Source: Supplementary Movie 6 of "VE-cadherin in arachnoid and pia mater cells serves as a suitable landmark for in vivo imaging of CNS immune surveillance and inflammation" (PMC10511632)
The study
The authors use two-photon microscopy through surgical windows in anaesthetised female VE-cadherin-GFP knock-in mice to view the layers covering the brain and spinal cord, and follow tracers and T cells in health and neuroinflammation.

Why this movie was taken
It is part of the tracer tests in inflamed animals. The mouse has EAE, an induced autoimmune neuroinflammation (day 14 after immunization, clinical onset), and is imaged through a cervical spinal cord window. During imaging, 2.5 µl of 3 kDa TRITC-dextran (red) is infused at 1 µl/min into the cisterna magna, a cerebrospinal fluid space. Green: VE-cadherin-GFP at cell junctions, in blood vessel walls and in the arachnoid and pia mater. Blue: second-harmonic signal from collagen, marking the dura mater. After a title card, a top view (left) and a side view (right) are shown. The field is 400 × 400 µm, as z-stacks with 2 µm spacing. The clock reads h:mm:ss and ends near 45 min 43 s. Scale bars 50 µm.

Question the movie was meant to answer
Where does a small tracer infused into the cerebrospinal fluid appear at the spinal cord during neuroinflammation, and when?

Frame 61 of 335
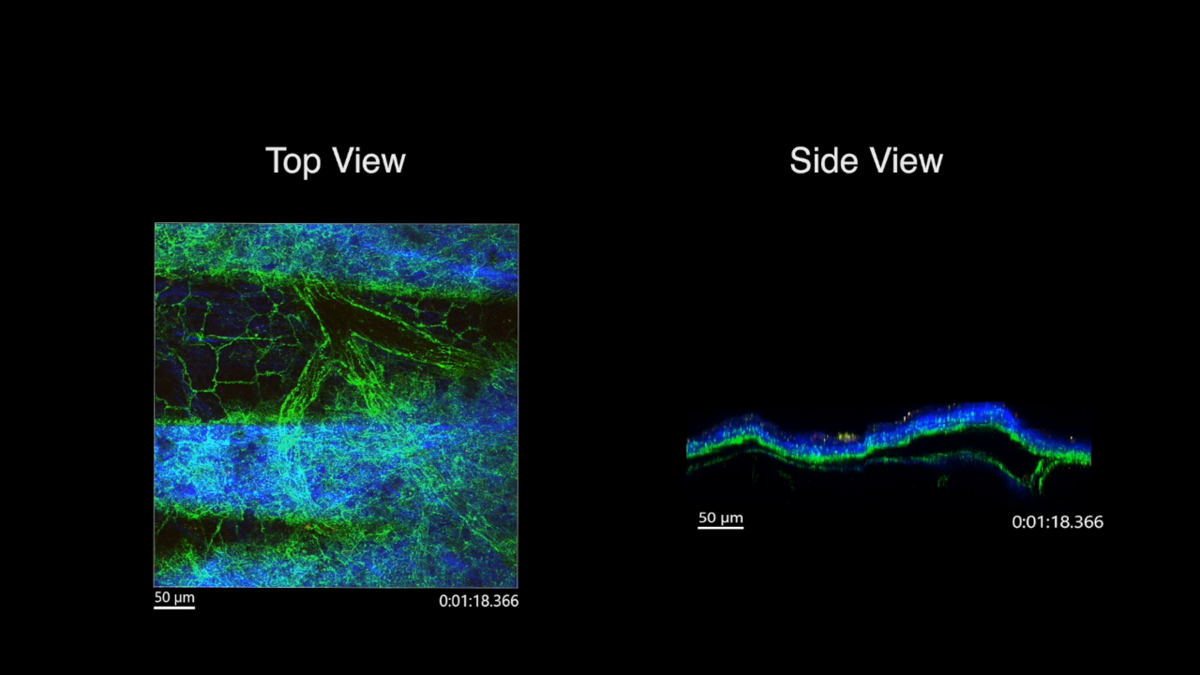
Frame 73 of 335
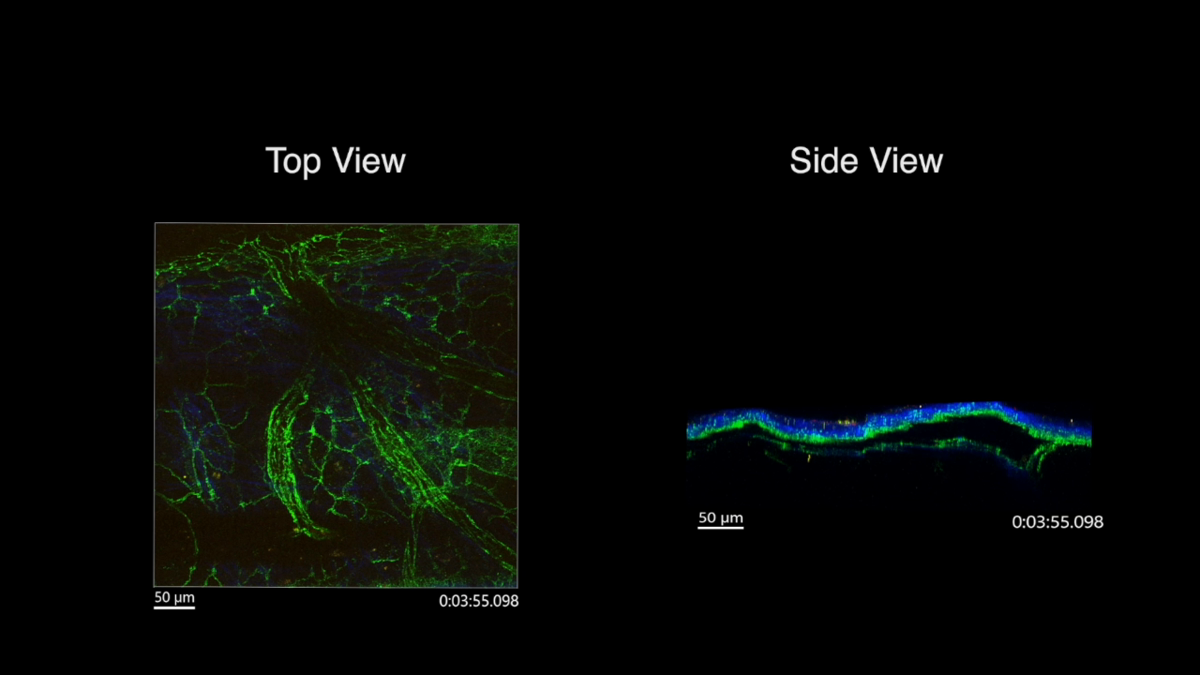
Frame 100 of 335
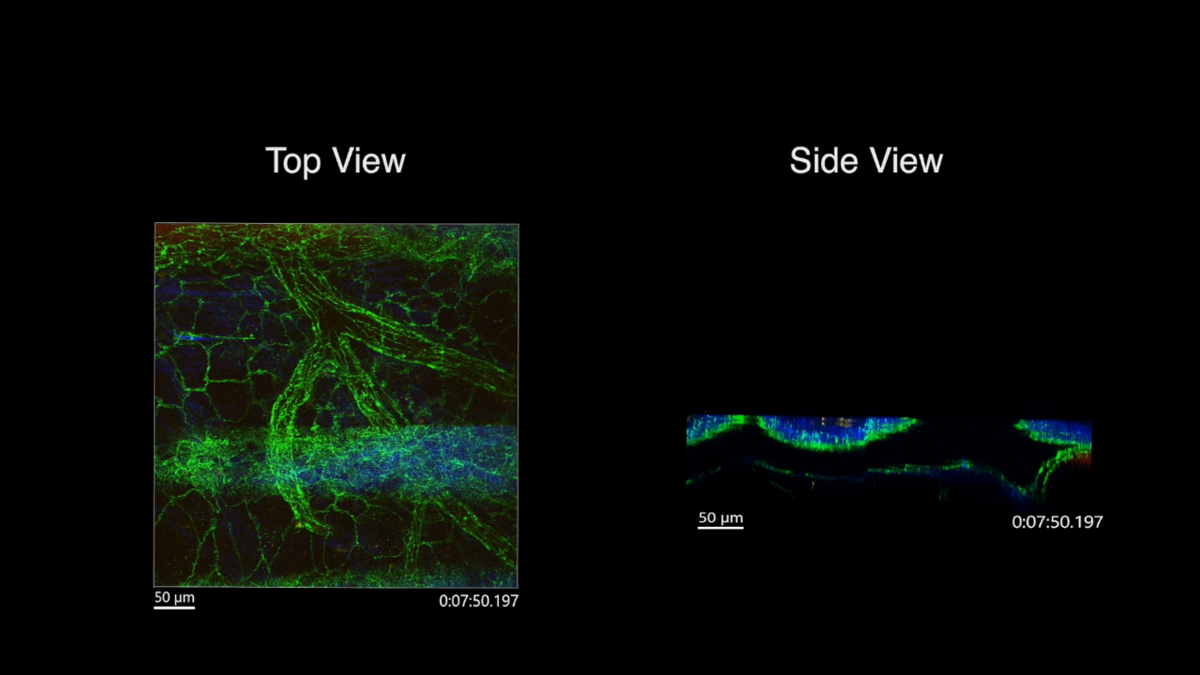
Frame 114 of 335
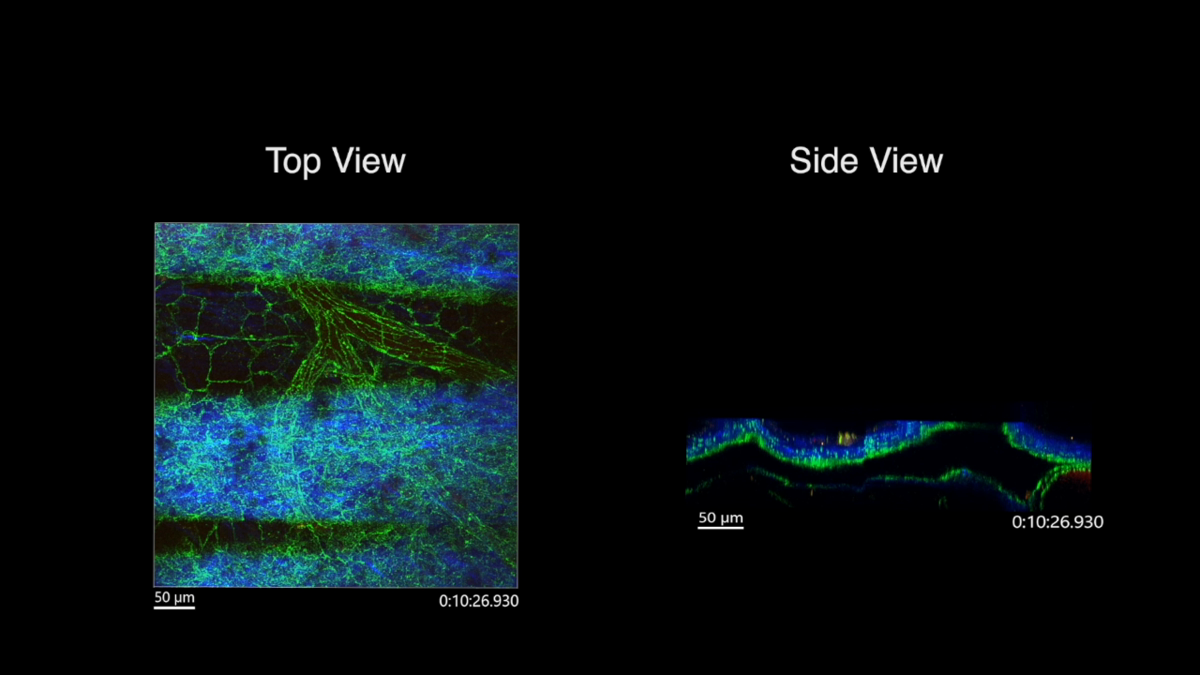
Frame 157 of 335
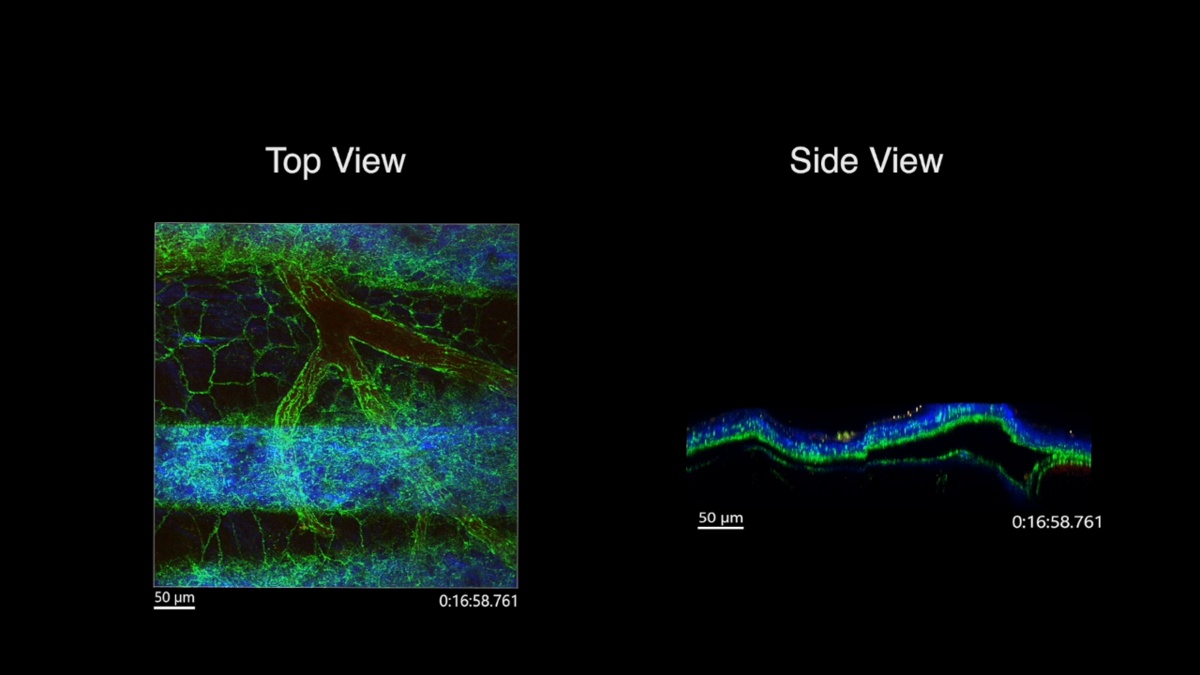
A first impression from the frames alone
Marginal channel gains dextran minutes before its own tributary, too large a lag for simple recirculation. Seen: tracer signal appears in the marginal channel at 5:13, when the open tributary lumen is nearly dark; the tributary becomes visible at about 9-10 min and clear at 14 min. Known: blood circulates around a mouse within seconds, so tracer mixed into systemic blood should reach both vessels almost together. The earlier reading that the tributary merely waits for recirculation is therefore weak unless dilution keeps it below detection. Inference: either concentrated tracer enters this vein locally upstream (a direct cerebrospinal fluid-to-vein route, perhaps opened by inflammation or infusion pressure), or the early signal lies in a fluid sleeve around the vein and only later signal is luminal. The probable start of infusion at about 4-5 min makes the first signal strikingly early.

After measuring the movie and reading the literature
Dye reaches main cord vein before its branch
In one movie of one inflamed mouse, dye infused into the brain fluid showed up in the main vein on the back of the spinal cord several minutes before it built up in the branch joining that vein, so the vein first carried dye-rich blood from somewhere else; whether that was a natural route or a leak at the cannula is not known.

This is one vein in one mouse. The cause was not testable here: there is no blood dye, infusion log, raw stack or healthy 3 kDa movie.

Dye that is already mixed into the body's blood should light neighbouring veins together. Here it does not. The vessel at the field edge, labelled dorsal vein in the paper, is dark at 0-3.9 min, rises at 5.2 and is highest near 7.8 min. The forked branch that joins it rises gradually and levels off near 14 min. The vein leads 3 of 3 measurable branch segments at 6 of 6 time points between 5.2 and 11.8 min, with non-overlapping 95% intervals; two more segments gave no usable signal. The early views are shifted in depth, but at 9.1-11.8 min the view matches later frames and the vein still leads at 3 of 3 points.

Some measurements cut the other way. The fall after the peak is seen only in the outer rows of the vein, and the stem-to-vein ratio wobbles between 0.59 and 1.03 after 14 min. I therefore rest the claim on the lead, not on the overshoot.

The vein also fills unevenly. Beyond the branch mouth it stays dark and then follows the branch (r=0.93), not the rest of the vein (r=0.03); dye also falls off towards the near wall early but not later. I infer streams of blood that have not yet mixed. A fluid sleeve should be brightest at the wall, which is not seen.

The first reader was right that simple recirculation fails. But a slow branch is not strange once the vein has its own supply, because the blood pool fills only as fast as dye enters it. An integral model fits no better than a delayed copy in any decisive way.

What supplies the vein is open. Passage from CSF into veins upstream is the authors' reading. A vein entered by the cannula is nearly as likely, given a subarachnoid space that stays dark. The healthy BSA movie has a dark vein, but the tracer differs.

The paper already reports 3 kDa dextran in subpial and dorsal veins at 10 min in EAE. Figures 7, 8, 9 and Supplementary Figure 1 show no vein time course. In healthy mice, another group found no immediate blood uptake of a 3 kDa tracer. What remains new is the order of the two veins and the uneven filling, in one animal.

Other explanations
1. Depth, dura or slab-shift artefact (15%). For: large shifts at 3.9-7.8 min; stem/DV ratio wobbles 0.59-1.03 after 14 min; with intravenous dye the DV can also look brighter than a branch. Against: the ratio changes from about 0.1 to about 1; lead persists at 3 of 3 slab-matched points.
2. Perivenous fluid sleeve (5%). For: no co-dye. Against: red lies inside the VE-cadherin wall, is weakest beside the wall early, and later runs on into the tributary lumen.
3. Pure systemic recirculation (under 5%). Against: predicts both lumens rising together.
4. Pre-infusion bleed-through or green spill (under 3%). Against: DV left is 24-25 at 0-3.9 min with bright green at 0-2.6, and rises while green is low at 5.2-6.5.

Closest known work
Nearest: PMC10511632 (source, opened), same movie; reports dye in subpial and dorsal veins at 10 min and proposes CSF-to-vein entry. Left as new: the DV leads its branch from 5.2 min, and the uneven filling at the confluence.
PMC5681558 (opened): healthy mice, lateral ventricle; no tracer, including 3 kDa-AF680, showed immediate blood uptake; the posterior facial vein rose at about 25 min with the saphenous vein. Same local-against-systemic logic, opposite result; healthy, other site and vein.
PMC11520187 (opened): active EAE, P40D800 tracer; spinal CSF flow impaired, systemic recovery at 60 min unchanged at onset. May explain the dark SAS; does not test rapid venous entry.
PMC11291892 (abstract only): fewer labelled perivascular spaces around veins than arteries.
Eight searches found no paper on this vein order.

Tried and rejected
Overshoot as main proof: dropped, since deeper rows lack it. DV as one uniform region: rejected. Integral model against delayed copy: not decisive. Two branch segments with no clear rise: uninformative. First SAS side-view crop: too coarse, replaced by gap measurement. Flow direction: cannot be measured; left to right is only inferred. Late red above the dura: not used, may be window fluid.

